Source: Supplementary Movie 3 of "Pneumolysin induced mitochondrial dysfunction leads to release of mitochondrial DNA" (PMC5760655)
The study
The authors expose a human alveolar epithelial cell line (A549), primary alveolar epithelial cells and living human lung tissue explants to Streptococcus pneumoniae or to purified pneumolysin, a pore-forming toxin, and use live imaging to examine the mitochondria.

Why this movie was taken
It is the untreated control for lung tissue, to be compared with tissue given the toxin. It shows alveolar epithelial cells in a living explant of tumour-free tissue from a patient having lung surgery, with no toxin and no bacteria. Cyan: mitochondria stained with MitoTracker Orange (false colour). Grey: tissue autofluorescence, which the matching figure attributes to collagen fibres; grey signal inside the cells is not explained. Spectral confocal time-lapse, single panel; the signals were separated by linear unmixing. The printed clock runs from 0.0 to 390.0 s. Scale bar 5 µm.

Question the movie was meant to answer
What shape are the mitochondria in unstimulated alveolar epithelial cells within living lung tissue, and how much, if at all, do they move over these minutes?

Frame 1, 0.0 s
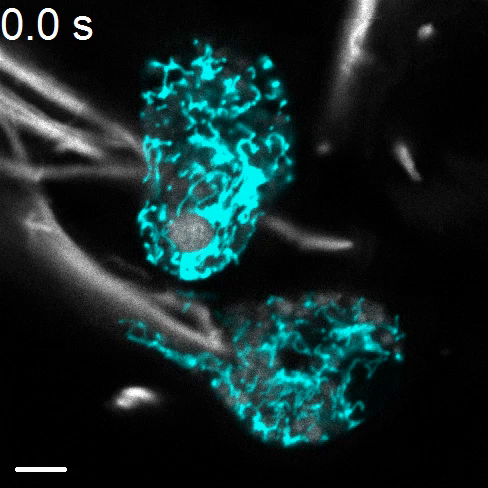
Two alveolar epithelial cells sit among collagen fibres of the alveolar wall in living human lung, and their mitochondria are mostly long, curved and branching tubules. Such cells line the air spaces, and the type II cells among them make surfactant, though nothing here identifies the subtype. In other cells, mitochondrial shape reflects a balance of fusion and fission, while motors and the cytoskeleton position the tubules. Pneumolysin pores let calcium in, which could upset that balance, so this toxin-free tissue sets the baseline for shape and movement.

In the upper cell, loops and threads run out to the cell edge among some short pieces and dots, which may be separate organelles or tubules crossing the optical plane. Mitochondria crowd beside and below a round autofluorescent body about 4 µm wide, too densely to resolve individually. That body is unidentified; it could be an inclusion, and it seems small for a nucleus. The lower cell holds a finer mesh around unstained spaces, perhaps nucleus or vesicles, and its mitochondria extend into a thin process along a collagen bundle.

MitoTracker Orange uptake depends on membrane potential, so the strong labelling suggests energized mitochondria at loading. One frame cannot show movement.

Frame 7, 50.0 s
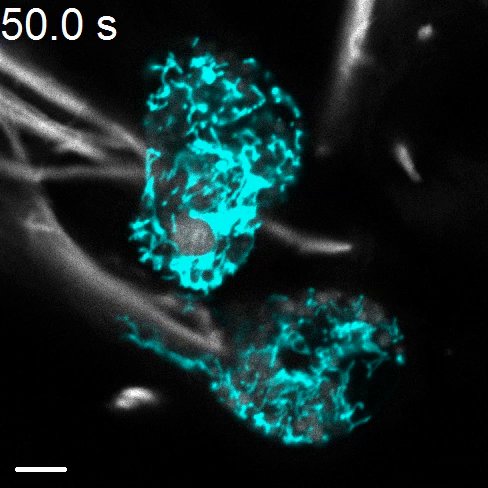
The upper cell changes shape and carries its mitochondria with it. Over about 40 s, its lower end and the far flank, away from the collagen bundles, each move outward by roughly 1 µm, and the lower flank bulges beside a slight waist. Most collagen stays in place, so tissue drift alone cannot explain this. Actomyosin tension or altered attachment to the wall could drive it, but neither is labelled.

Its mitochondria remain tubular while their arrangement changes. Two parallel threads at the waist draw together, and the dense mass at the lower end opens into loops around unstained gaps. The shared, gradual displacement suggests mitochondria riding on cytoplasmic deformation more than each travelling by motors, though motors may contribute. The finer mesh above the autofluorescent body may partly be other tubules entering focus, so I would not call fusion or fission.

The lower cell largely holds its shape, with only small local shifts such as a tubule tip reaching outward at its edge. Mitochondrial movement therefore differs between these untreated neighbours.

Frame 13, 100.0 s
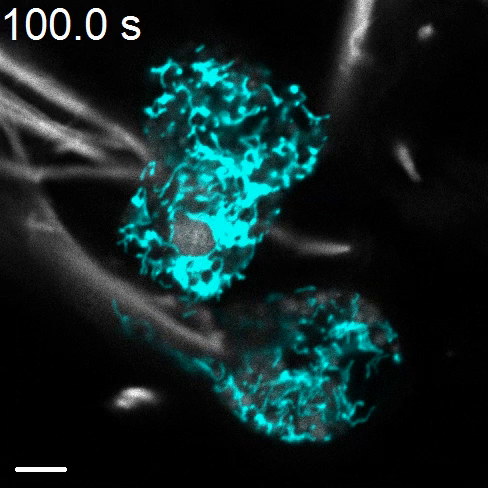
The upper cell keeps reshaping, now mainly by pushing its far flank toward the neighbouring collagen fibre. That flank advances steadily by about 2.5 µm in 50 s and sharpens from a rounded edge into a point, while the autofluorescent body and most collagen stay in place. This local protrusion argues against whole-cell drift. Actin-driven extension or cortical contraction is plausible, though a passive pull from the tissue could look similar. The cell's section also enlarges by about a tenth, so some cytoplasm is probably entering the plane.

Mitochondria enter the advancing flank as intact threads and loops, one stretching to its tip, which supports the earlier idea that they ride with the cytoplasm. The opposite lower flank also spreads by about 1 µm, and the threads at the waist separate again, so their approach did not lead to lasting fusion.

The lower cell keeps its outline, and one edge tubule lengthens, but its mitochondrial signal nearest the upper cell falls by about 30% while its far side loses under 10%. Mitochondria in its thin process dim too. Because autofluorescent granules and collagen nearby also fade, this side is probably leaving focus rather than losing membrane potential.

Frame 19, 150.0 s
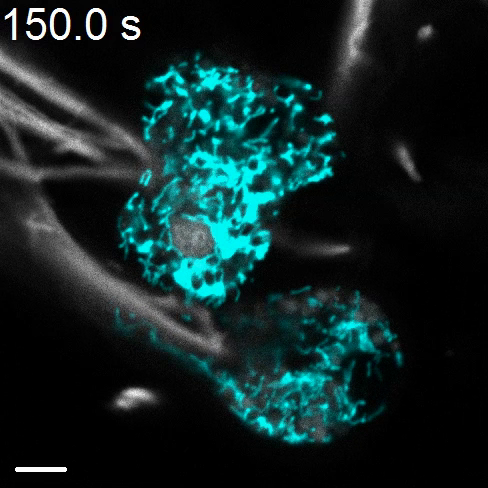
The upper cell's protruding flank broadens, its leading point giving way to a blunt front. Below the former tip, the edge advances by about 1.5 µm, while the opposite upper shoulder draws back by roughly 1 µm. Cytoplasm is probably being redistributed as cortical tension changes, but the section grows by nearly another tenth, so the cell is probably also tilting or rising into the optical plane.

Mitochondria again fill the advancing region. Beside the nearly stationary autofluorescent body, a second bulge gains bright loops mainly between 130 and 140 s, where there had been only a thin tubule along the edge. Cytoplasmic flow or tubules rising into focus could explain this faster change; the collagen fibre beside the bulge fades over the same interval, which shows that depth is changing locally.

The upper cell now shows more short pieces and dots, and some long threads are no longer continuous. Since other threads appear within formerly dark spaces, shifting focus is at least as likely as fission. The lower cell keeps its outline and its far-side network, with local tubule bending. Its mitochondria nearest the upper cell keep fading, by about another quarter, and a dark space widens there, perhaps as the section passes into its nucleus.

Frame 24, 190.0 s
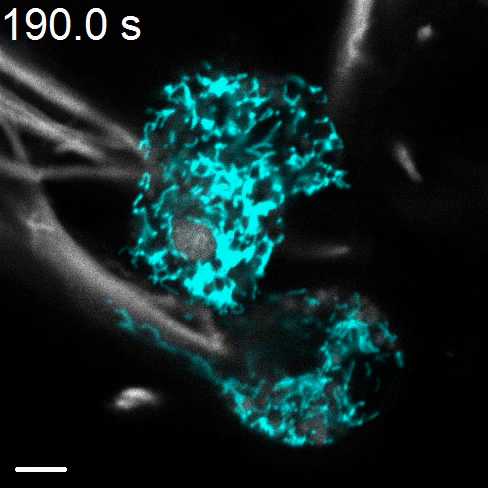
The upper cell now shifts its margins in a coordinated way, drawing in on one side while extending on the other. The lower flank nearest the collagen bundles and the upper edge retract by about 1 µm, while the far-flank protrusion, the bulge beside the autofluorescent body and the lower end each advance by a similar amount. That body and the threads at the cell centre move much less, so the periphery is deforming around a steadier interior. Contraction on one side could push cytoplasm to the other, though the cell may also be tilting through focus.

Mitochondria follow these margins. A small hairpin-shaped mitochondrion beside the collagen ends stays nearly in place, perhaps near an attachment site. Long threads and a wide loop reappear in the upper region, which weakens fission as the reason for the earlier short pieces.

In the lower cell's thin process, the mitochondria brighten into a wavy thread again, supporting a focus change rather than lost membrane potential. The tubules facing the upper cell fade, with little change in cell outline.

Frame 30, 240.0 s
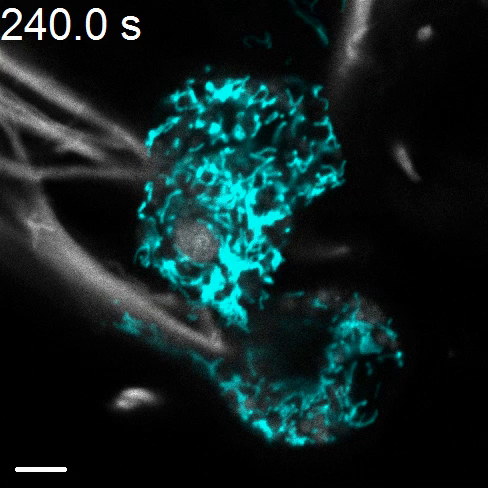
The upper cell keeps redistributing its contents, now mostly toward the neighbouring cell. Its lower end advances steadily by nearly 2 µm, while the flank facing the collagen bundles and the shoulder above it draw in by about 1 µm. The far-flank protrusion has stopped advancing and its tip withdraws slightly, so protrusions here are transient. Contraction on one side may still be driving cytoplasm toward the other.

The mitochondria stay tubular and move with the cytoplasm, and the dense lower mass opens around a dark gap. Short pieces at the shoulder become one longer thread; fusion is possible, but alignment or overlap would look the same.

By 230 s, faint mitochondrial threads appear above this cell, separated from it, and they are rearranged 10 s later. They probably belong to a third cell, moving or rising into focus.

The lower cell holds its outline while one edge tubule curls into a hook. Mitochondria in its thin process blur again, a reversible change that fits focus better than lost membrane potential.

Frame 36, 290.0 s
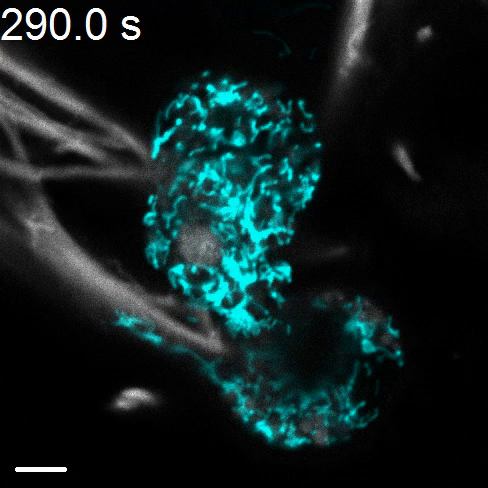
The upper cell now narrows from both sides. The far flank that had been protruding withdraws steadily by more than 2 µm, and the flank facing the collagen bundles draws in by about 0.7 µm, mostly after 260 s. The lower end broadens near its neighbour and its side bulge advances slightly, leaving a notch above that bulge. Cortical contraction could squeeze cytoplasm downward or out of the optical plane, though tilting could also shrink this section. Contraction on one side pushing cytoplasm to the other no longer suffices, because both flanks retreat.

The mitochondria crowd together in the retreating flank without widespread rounding, while the dense lower mass opens into loops around unstained gaps, possibly vesicles. A small central ring remains recognizable, so cell deformation need not dismantle the network.

The lower cell keeps its outline while its inner mesh fades. Mitochondria in its thin process sharpen again, consistent with focus changes. The faint threads above take new positions and orientations every 10 s, so the third cell is probably moving, much faster than either neighbour, and not simply rising into focus.

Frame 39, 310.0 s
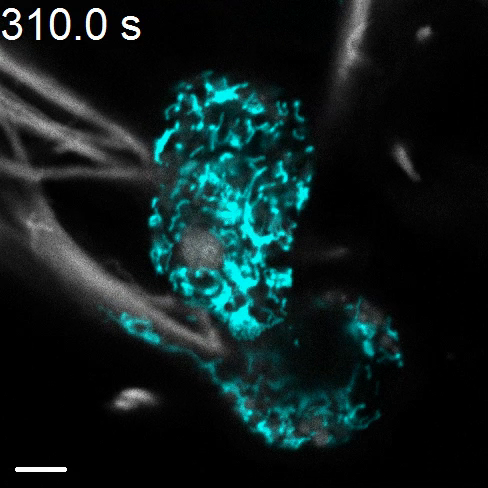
The upper cell keeps narrowing, but more slowly. Its far flank draws in by another 0.7 µm or so and the flank facing the collagen bundles by about 0.5 µm, while the notch above the side bulge persists. The lower end and the autofluorescent body settle slightly toward the neighbouring cell as the collagen stays put. Contraction of the upper part pushing the contents downward would fit, though a slow tilt or sinking through focus remains possible.

The mitochondria pack closer along the retreating far flank, yet the long curved thread and the ring at the cell centre stay recognizable. At the shoulder, a rod-shaped mitochondrion thickens while the thin thread along the edge breaks up into short pieces. Because this happens at a moving margin, focus or overlap explains it as well as fission or fusion.

The lower cell keeps its outline. Mitochondria in its thin process resolve into a small loop, and an edge tubule straightens outward. Only one faint thread remains above the upper cell at 300 s and none at 310 s, so the mobile third cell has probably moved away or left the focal plane.

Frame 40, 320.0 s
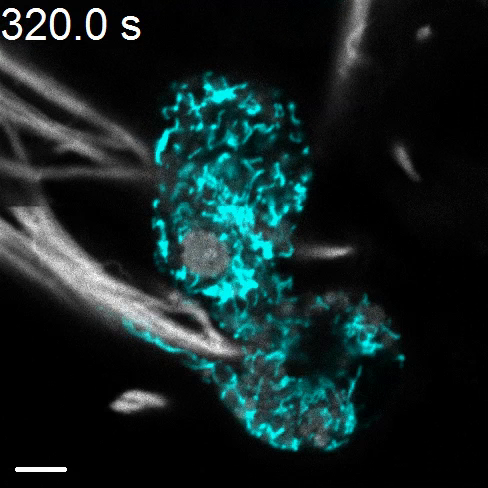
The cells probably did not remodel suddenly here; we are now seeing a different depth of the same tissue. The large collagen bundle breaks abruptly along a scan line and sharpens below it, with new fibrils appearing, so the focal plane must have jumped mid-frame. Above that line, the upper cell keeps its outline and threads, with only small shifts such as the shoulder rod joining a hooked thread.

The new depth shows that tubular mitochondria are not confined to one plane. The lower cell contains a finely branched network around a smaller unstained space, possibly its nucleus, so the mitochondria that had faded there were out of focus rather than lost. Its process carries a continuous mitochondrial thread along the collagen. The small autofluorescent granules among the tubules, visible since the start but fading since then, stand out again; they could be lysosomes, or lamellar bodies if this is a type II cell.

The upper cell's dense lower loops give way to finer threads beside its neighbour, and its large autofluorescent body is cut at a wider level, about 4.5 instead of 3.6 µm. Neither change can be read as fission, fusion or growth.

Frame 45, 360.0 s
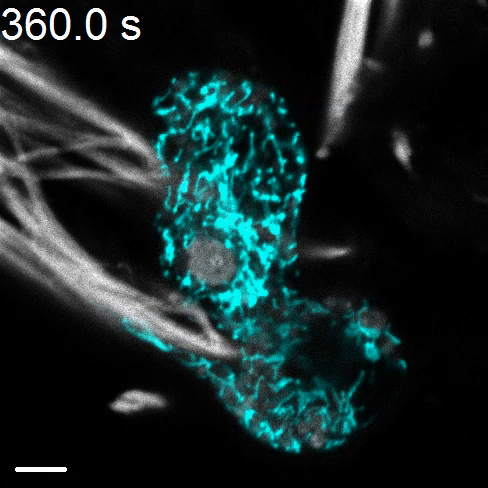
The upper cell resumes its deformation at the new depth, and because the collagen is nearly unchanged from 330 s on, these later changes come mainly from the cells. Its lower flank beside the collagen draws in by about 0.8 µm, while the autofluorescent body moves a similar distance toward the neighbouring cell. Contraction pushing the contents that way remains plausible, though the cell could still be tilting.

The mitochondria stay tubular. A small ring and a bracket-shaped mitochondrion persist from 330 s, so their network deforms without wholesale dismantling. Near the far flank, short pieces and dots give way to longer threads by 350 s; tubules swinging into the plane explain this as well as fusion does.

The lower cell keeps its outline but is not static inside. On its outer side, branched mitochondria gradually reduce to a compact clump as a round autofluorescent body becomes clearer beside them. Local displacement by that body is possible, but one clump does not establish fragmentation.

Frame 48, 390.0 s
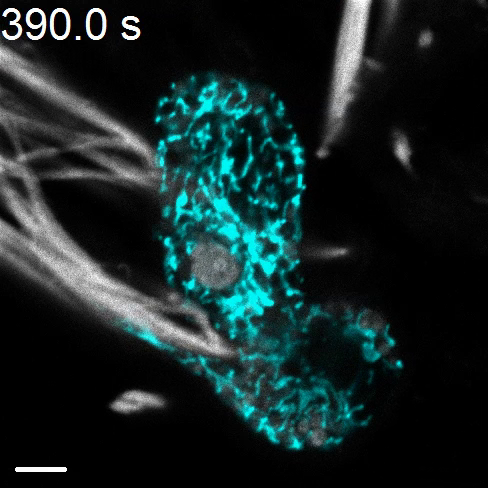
The upper cell ends the recording still deforming, but gently. Its flank by the collagen and its upper shoulder draw in by up to about 0.5 µm, and the autofluorescent body moves a similar distance toward the neighbouring cell, carrying its small inner ring along. Most collagen stays put, so slow contraction remains a likely cause, but the fibre beside the cell dims by about a quarter, so a tilt or local change in depth probably adds to it.

Mitochondria are carried with this shift. At the cell centre, a dense patch draws out into oblique strands pointing past the autofluorescent body, perhaps aligned by cytoplasmic strain or microtubules. The small ring and a long rod persist, while the bracket-shaped mitochondrion looks more beaded, which could be early division or just partial loss of focus.

In the lower cell, the compact clump opens into a curved tubule beside the autofluorescent bodies, arguing against lasting fragmentation there, and a long thread near the unstained space disappears as others bend outward.

Over 390 s, these untreated cells keep largely tubular mitochondria that move mainly with their cytoplasm, without widespread rounding.

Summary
Two cells held among alveolar-wall collagen keep energy-supplying mitochondrial networks that bend as their cytoplasm deforms. At 0 s both contain mainly curved, branching tubules with some short pieces. The upper cell extends its far flank by 4–5.5 µm, furthest near 200 s, then withdraws about two-thirds of that by 310 s. Its section grows by about a quarter by 150 s and later shrinks, so cytoplasm also moves through the plane. Meanwhile its lower end approaches its neighbour, and by 390 s its autofluorescent body has moved about 4 µm the same way, most of it after 240 s. Actomyosin contraction is a plausible cause, but cell tilt could contribute. Mitochondria fill the protrusion and pack together as it retreats, without widespread rounding. The lower cell largely keeps its outline while tubules bend. Its mitochondria facing the upper cell fade by about two-thirds before 210 s, but a filled network is visible there after the focal plane jumps mid-frame at 320 s, so the fading was probably a change of depth. Shapes before and after the jump are not directly comparable.

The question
The movie answers the question partly. Shape is fairly clear: these mitochondria are mostly tubules, threads and loops, with some short pieces, at 0, 240 and 390 s. The many short pieces at 150 s are followed by longer threads, so they do not show lasting fragmentation. Movement differs between the cells: up to 310 s, patches of mitochondria in the upper cell typically shift about 0.08 µm per 10 s, adding up to micrometres, against about 0.01 µm in the lower cell's far side. Gentler movement continues after 330 s while most collagen stays steady. Motor transport, fusion and fission cannot be separated from cytoplasmic flow and depth change in one plane. Two cells give only a limited baseline. In the paper's matching toxin movie, by contrast, mitochondria are mostly separate round dots with almost no measurable shift, but that is one other cell.

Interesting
1. The upper cell behaves almost like a migrating cell, extending and withdrawing a flank while shifting toward its neighbour. It could be contractile epithelium, a loosened cell, or even a macrophage despite the label. A third cell's faint mitochondria change position every 10 s above it from 230 to 300 s, perhaps a mobile immune cell. I am confident the upper cell deforms but unsure of either identity. Volumetric imaging, EpCAM, pro-SPC and CD68 staining, and myosin inhibition would test this.

2. The upper cell's autofluorescent body, about 4 µm wide, shows a small inner ring and travels with surrounding mitochondria. A lysosomal or phagocytic inclusion seems likelier than a nucleus: in the toxin movie, the rounded structures labelled by the caspase reporter, probably nuclei, are 8–9 µm wide and a smaller autofluorescent body lies beside one. Its identity is still open. DNA, lysosome and lipid dyes would settle it.

3. Mitochondria loop around unstained gaps about 1 µm wide, clearly at 150 s. They might wrap lipid droplets or lamellar bodies, perhaps supporting lipid handling. I am moderately sure of the gaps, but not of contact. Lipid or ABCA3 labelling with electron microscopy would test it.

